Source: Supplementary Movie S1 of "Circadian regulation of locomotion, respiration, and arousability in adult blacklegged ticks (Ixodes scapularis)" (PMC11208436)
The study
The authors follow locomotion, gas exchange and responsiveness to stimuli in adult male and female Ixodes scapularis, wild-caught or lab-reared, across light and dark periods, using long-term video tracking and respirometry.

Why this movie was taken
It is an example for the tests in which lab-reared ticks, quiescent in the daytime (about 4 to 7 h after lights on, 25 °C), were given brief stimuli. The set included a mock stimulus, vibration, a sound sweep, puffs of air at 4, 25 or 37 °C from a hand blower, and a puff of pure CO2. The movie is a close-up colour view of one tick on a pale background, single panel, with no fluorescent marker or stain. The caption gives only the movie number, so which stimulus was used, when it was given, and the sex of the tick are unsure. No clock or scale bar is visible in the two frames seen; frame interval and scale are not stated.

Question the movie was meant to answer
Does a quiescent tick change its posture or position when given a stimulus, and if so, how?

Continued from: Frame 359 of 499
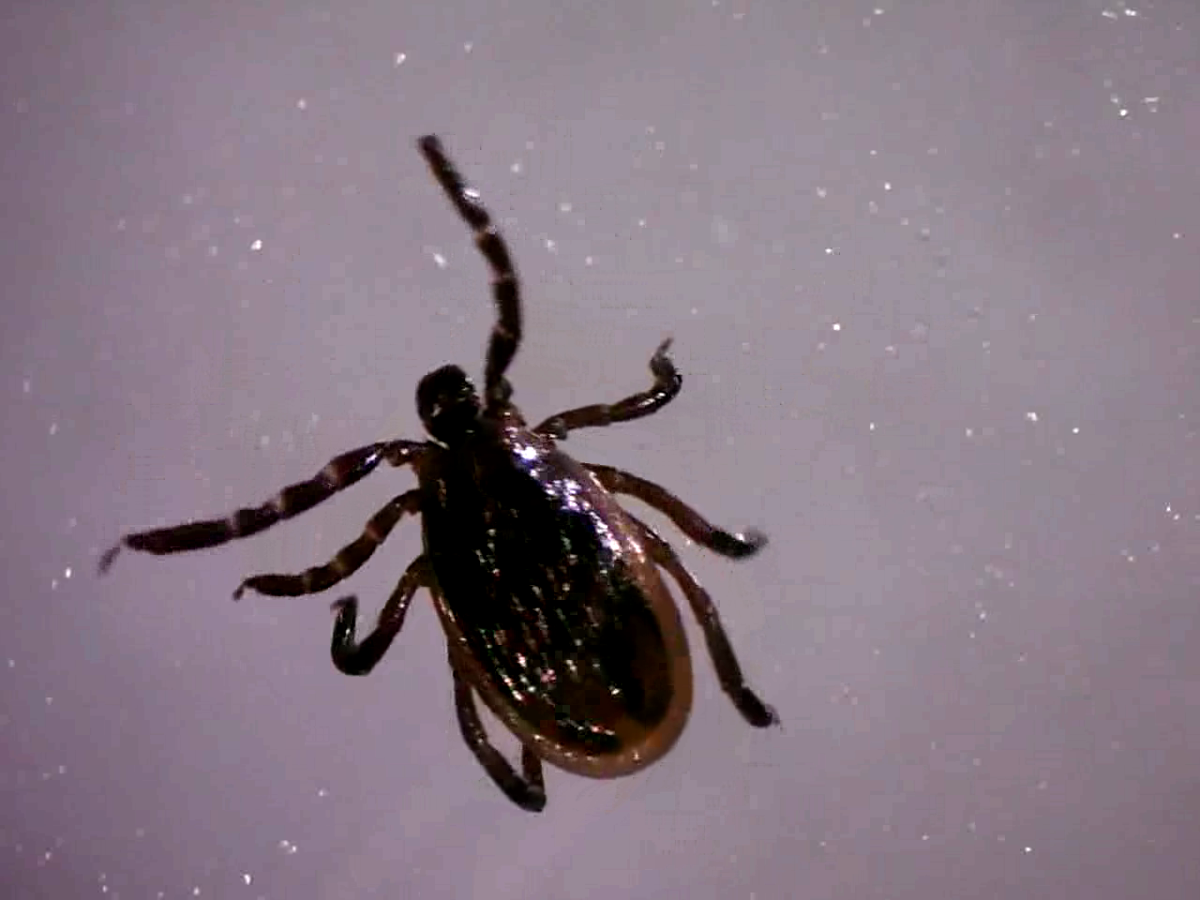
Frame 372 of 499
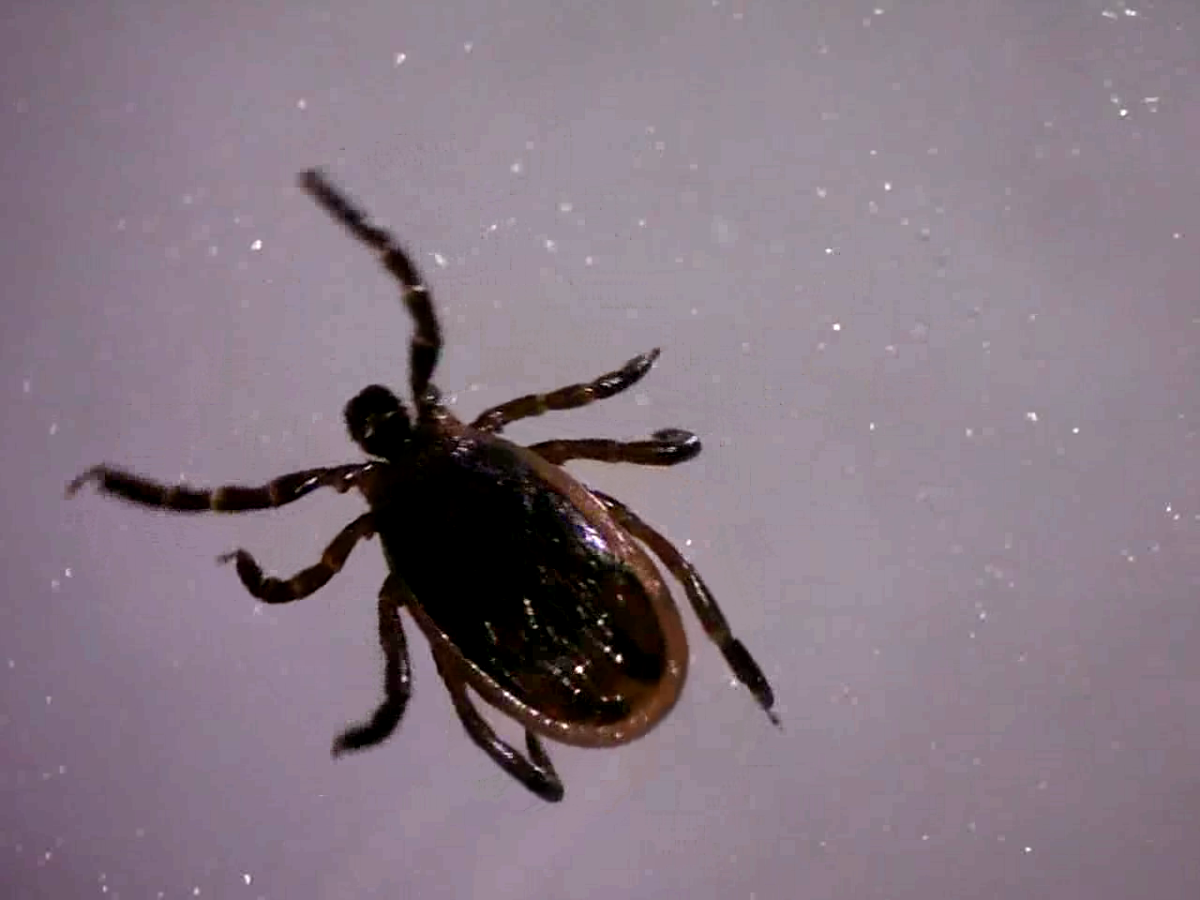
The tick keeps pivoting to its left, about 10 degrees more, with opposite swings by the third legs. The right third leg finishes its forward swing by about frame 368, then holds its place with its end curled. The left third leg, an anchor so far, uncurls only around then and swings backward and outward through frame 372. This pattern suits a turn on the spot: the body's rotation leaves outer feet behind and carries inner feet forward relative to the body, so outer legs must recover forward and inner legs backward. The synganglion therefore probably reverses swing direction between sides.

The left second leg shifts its tip forward until about frame 363, then holds it still while bending, becoming the anchor it was not before. New support again precedes release. The right second and fourth legs also keep their tips fixed, while the left fourth stays folded.

The left foreleg sweeps forward against the turn, an active movement; the right mostly rotates with the body. Both could still sample air, but forward travel remains slight.

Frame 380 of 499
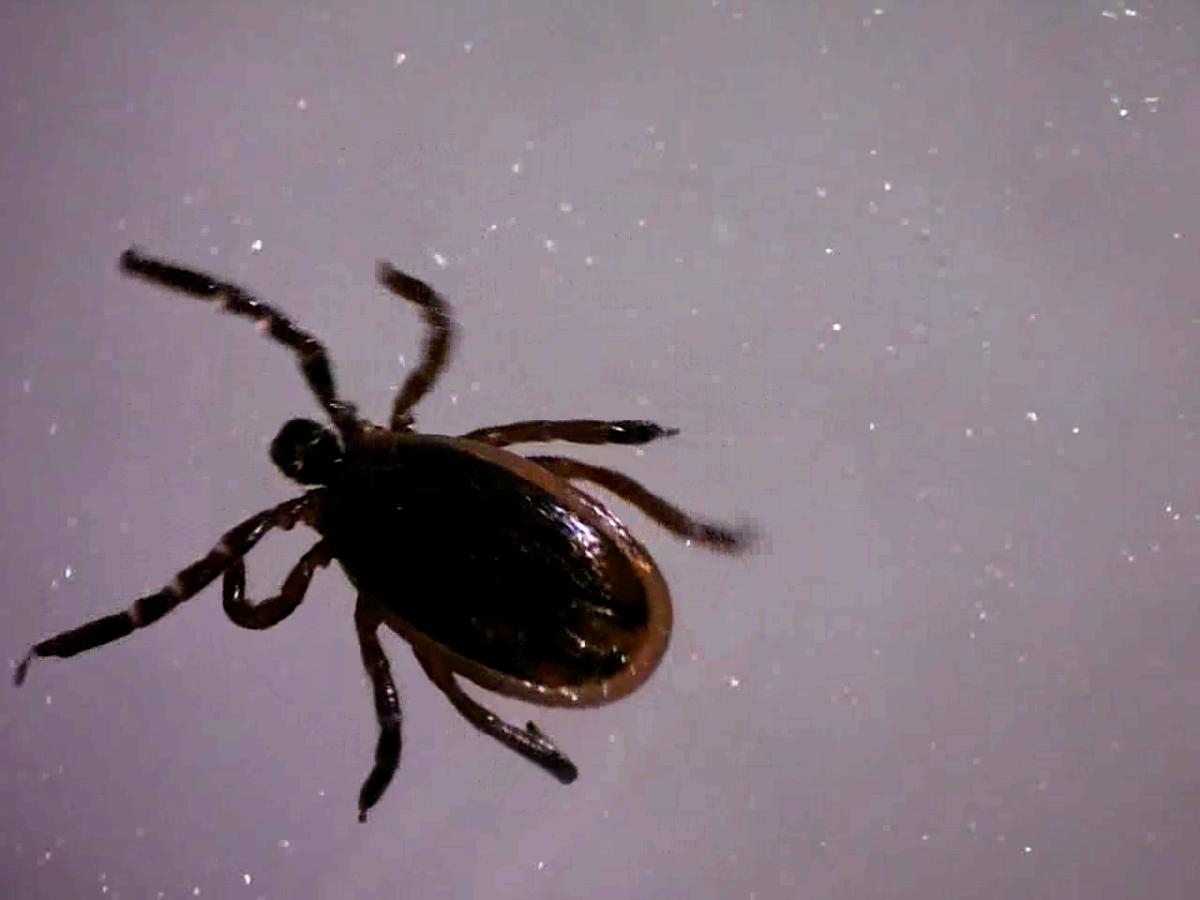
The tick's turn to the left begins to become walking: over about 13 degrees of rotation, the body also advances by roughly a tenth of its length. The right second leg lifts after frame 373, swings rapidly forward by frame 377, then slows, still bent and blurred. The right fourth releases at about frame 375 and is still swinging at frame 380. The right third stays planted between them, its curled end flattening as it probably takes the load they gave up.

On the left, the third leg completes its backward swing and settles after frame 376, while the second folds tightly around a nearly fixed tip and probably pulls. Neighbouring legs thus alternate, resembling part of the alternating four-leg gait known from other arachnids. Local inhibition between leg circuits in the synganglion could produce this.

The forelegs turn further than the body: the left sweeps outward and back, fastest by frame 376, while the right swings across the front. They could sample air, but the left may be reaching for support.

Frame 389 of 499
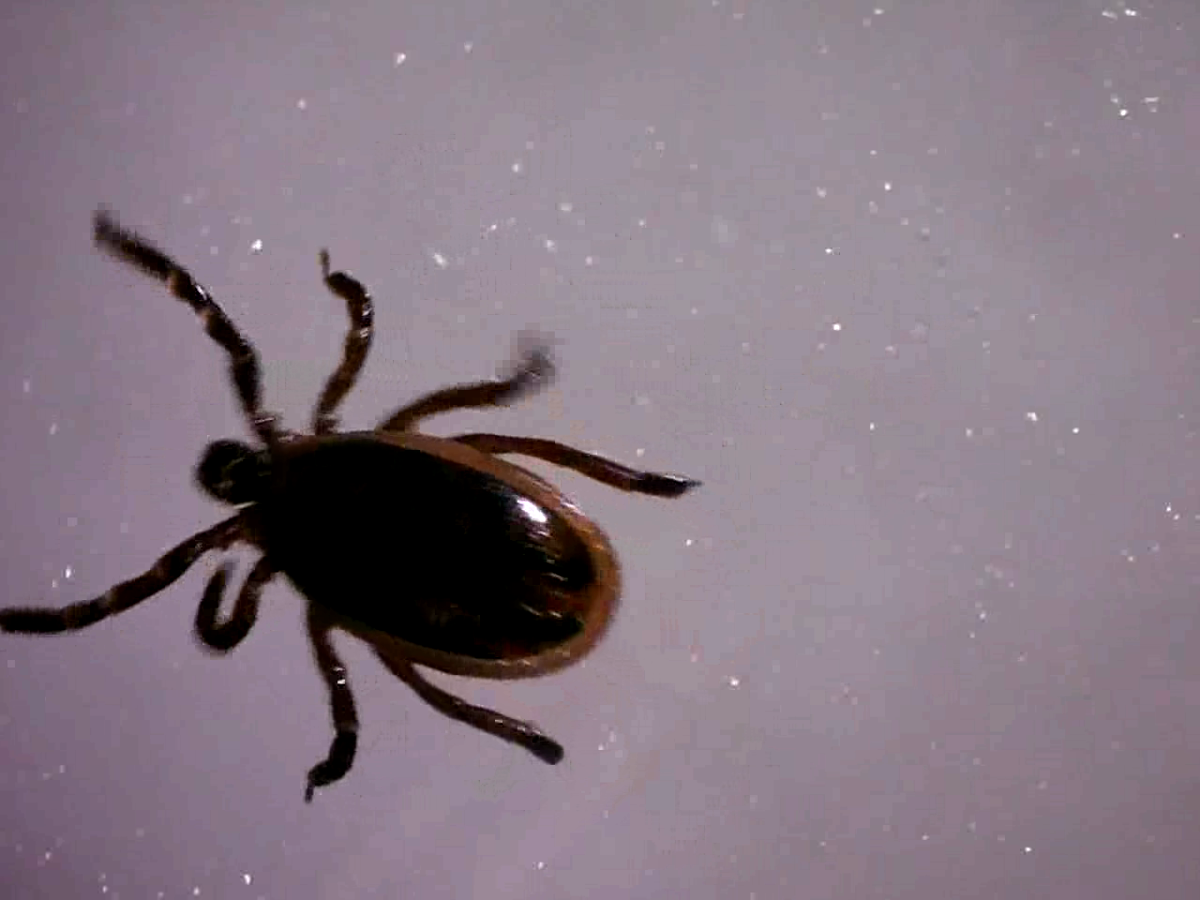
The tick now completes the right-side exchange and carries itself forward. The right second leg, blurred in its swing at frames 380-381, plants its bent end by frame 383, and the fourth slows into place at about the same time. Only then, around frame 386, does the third lift and swing quickly forward. This is the reverse of the earlier phase, when the third stood while its neighbours swung, so alternation of adjacent legs, guessed from one half-cycle, is better supported. The timing fits load feedback from new footholds permitting release, with mutual inhibition between leg circuits.

The body advances by roughly 15% of its length, mostly after frame 385, but turns left only about 6 degrees, so propulsion is overtaking rotation. The left fourth extends behind a nearly fixed tip, probably pushing, while the left second folds and probably pulls. The left third did not settle as firmly as I noted; its tip creeps forward until about frame 386, then holds.

Both forelegs stay extended, the right one blurring as it swings, so odour sampling could continue during walking.

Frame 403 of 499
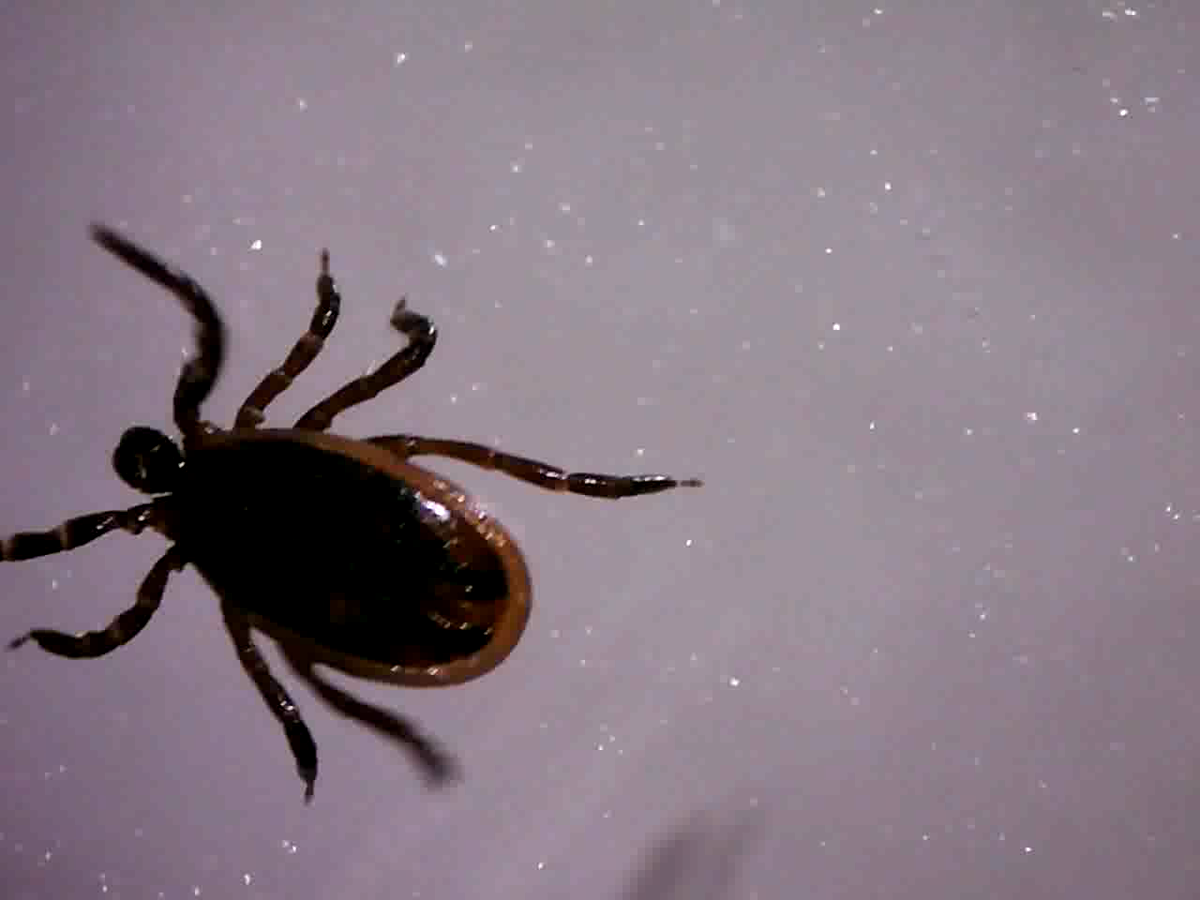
The tick is now walking with legs coordinated across the body as well as along each side. The right third and left second legs swing forward together and are mostly through by frame 394, while the right second, right fourth and left third keep their tips planted. This is most of the diagonal pattern of an alternating four-leg gait, so cross-body inhibition or timing within the synganglion is now likely.

The left fourth leg belongs to the swinging set but lags: its tip creeps, then lifts only around frame 401, after the other two have swung. At the same time the right foreleg bends and draws inward toward the head, so it is being folded and is not taking a forward step.

The body advances about 20% of its length, fastest before frame 394, then slower. The right fourth straightens behind a fixed tip, probably pushing, and the heading drifts a few degrees back to the right. A blurred object or shadow appears behind the tick by frame 403, too late to have triggered this walking.

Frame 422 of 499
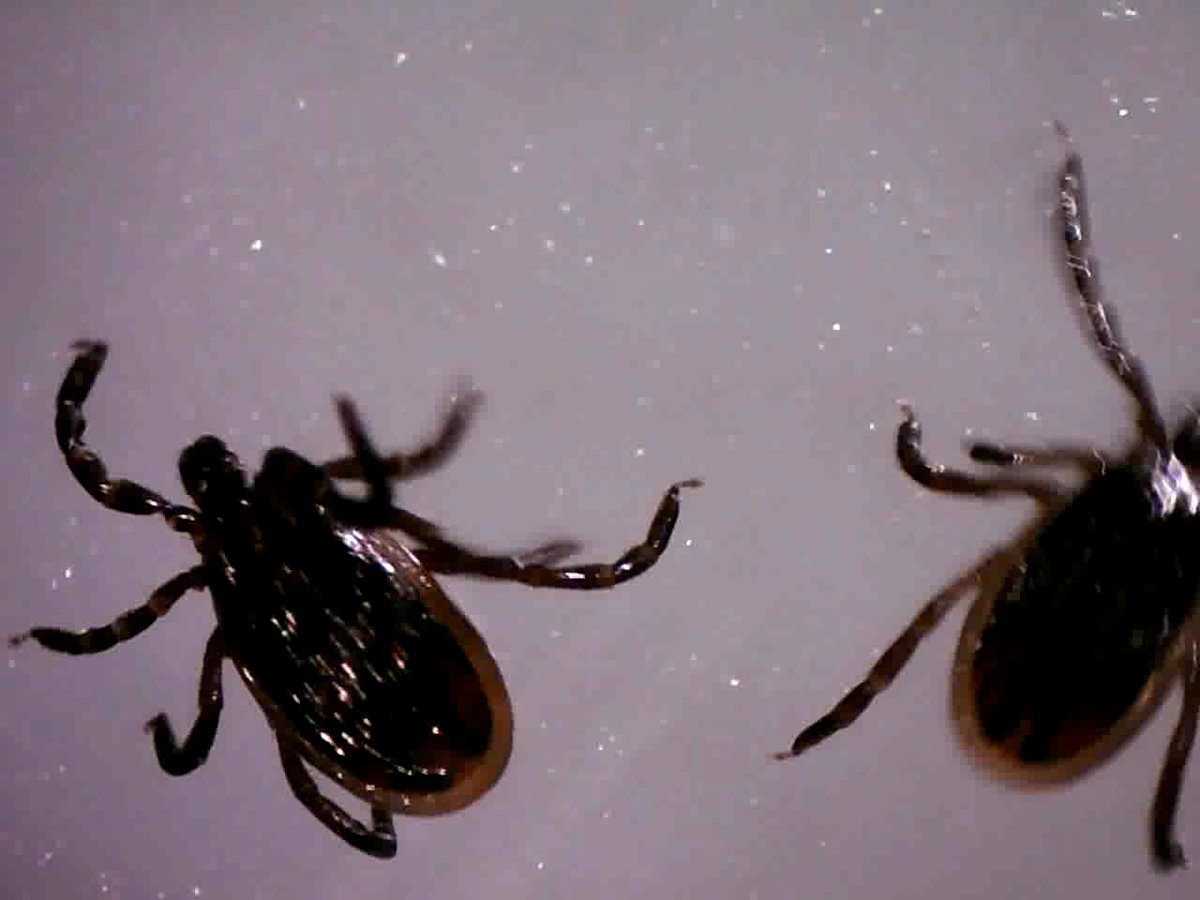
The tick stops advancing, draws its body back and toward its left by about a fifth of its length, and pivots roughly 25-30 degrees to its right while a second tick, also probably a male, walks past behind it. The blurred object at frame 403 was probably that tick's raised foreleg. As the newcomer crosses, individual legs blur in swing while others stay sharp, so it is already in active walking.

The first tick's left second and right fourth legs keep their tips fixed, and the newly planted left fourth flexes, probably supporting the turn. The right foreleg folds back over its neighbour by frame 413. The right second then gives up its foothold, and after frame 416 the third swings rapidly backward. This mirrors the earlier left turn, supporting the idea that the synganglion reverses swing direction in inner legs.

The pivot strengthens around frame 409, when the newcomer is close, and turns the tick toward its path. Vibration or odour could have prompted it, but no contact is visible, and foreleg folding began early, so coincidence remains possible. Two active ticks could share one stimulus.

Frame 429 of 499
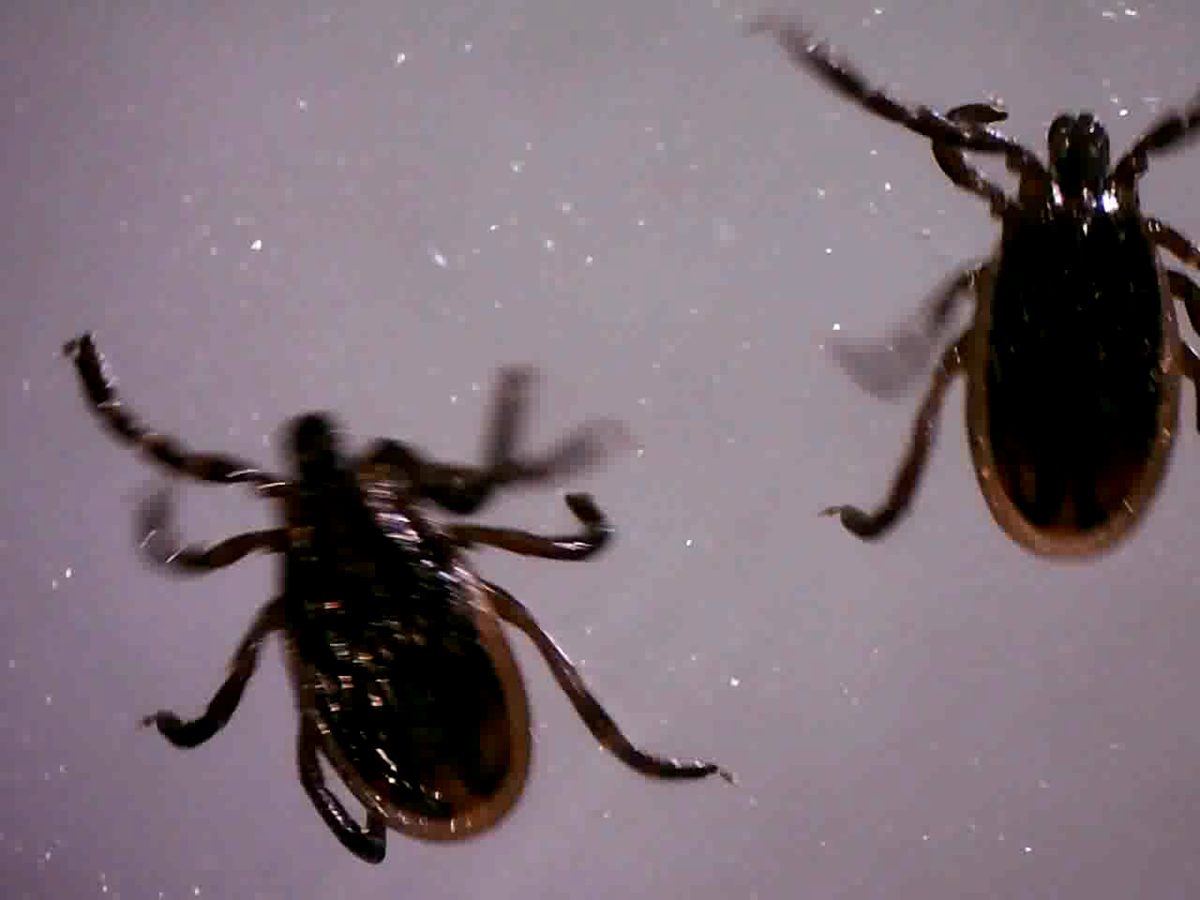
The first tick continues its right turn by replacing its supports, turning about 15 degrees and shifting right by roughly an eighth of its body length. The right third leg finishes its backward swing and settles by frame 424. Only then does the fourth lift, swinging rapidly backward to a new foothold by frame 428. The left second leg lets go around frame 427, and rotation speeds up. The left foreleg keeps its tip fixed and straightens as the head moves away, so it is probably planted and pushing rather than sampling. The right second leg moves in bursts with brief sharp pauses near frames 424 and 426, as if testing for a foothold. Only the folded right foreleg stays raised, where it could still sample.

The second tick walks forward while turning left about 25 degrees. Its left second and fourth legs swing while the third stays planted; the third lifts only after the fourth has landed. The same sequence in another animal suggests a shared motor program, probably synganglion rhythms gated by load feedback.

Opposite turns bring their headings closer to parallel. Mutual detection is possible, but without visible contact, independent search remains as likely.

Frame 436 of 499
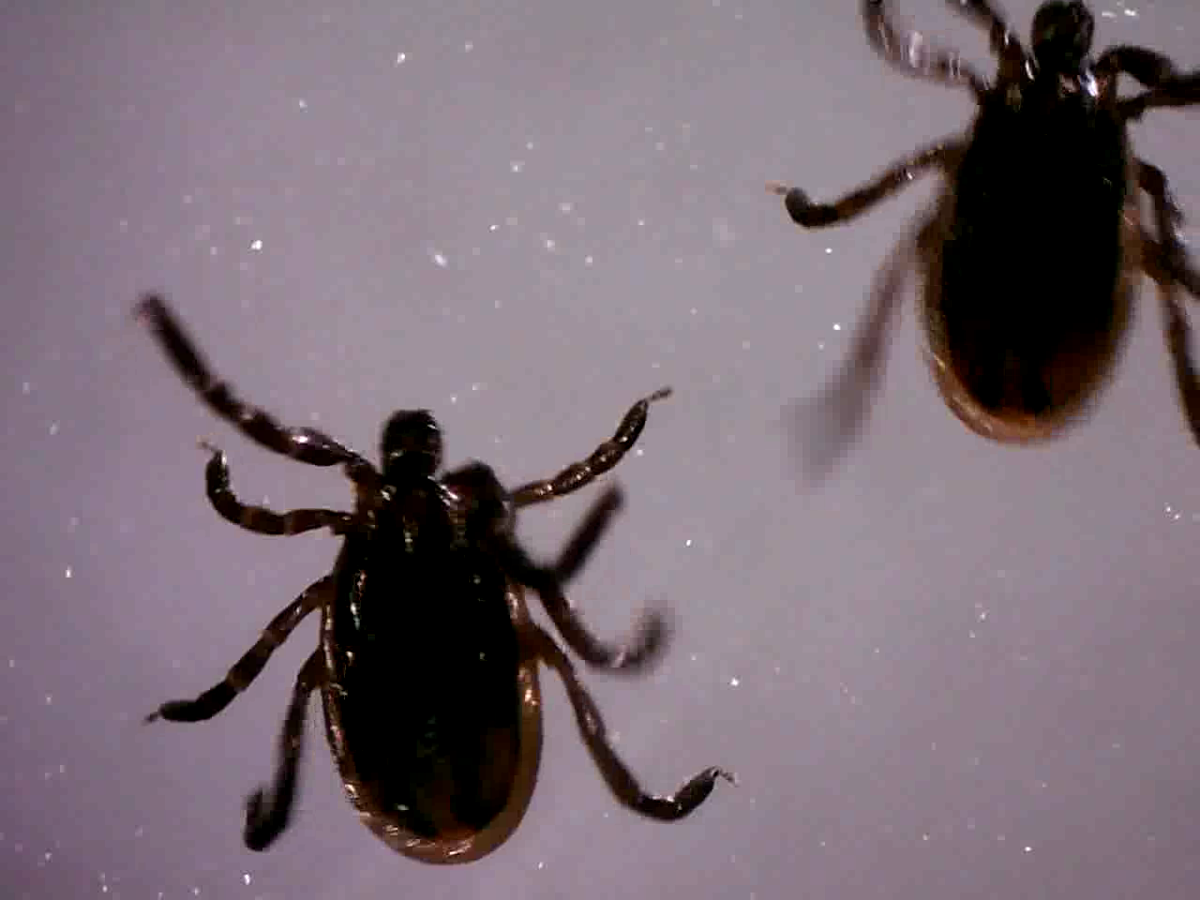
The first tick slows its right turn as it hands its weight to new footholds, rotating about 15 degrees, fastest before frame 431. The left second leg plants by frame 431 and the right second, which has been stepping, by about frame 433. As they take hold, the left foreleg and the right third leg let go, around frames 433-434. The third swings backward and the left fourth opens outward, while the left third and right fourth hold their tips. The right foreleg stays folded, blurred and probably raised; the left, no longer planted, could sample again.

The second tick advances about a quarter of its length, its left turn over. Its left third leg plants by about frame 433, then the second and fourth lift and the fourth swings by frame 436. This completes the alternation seen earlier, strengthening the case for a rhythm gated by load feedback in the synganglion.

The headings are now within about 10 degrees, but the first tick does not advance after the second, so pursuit is not shown.

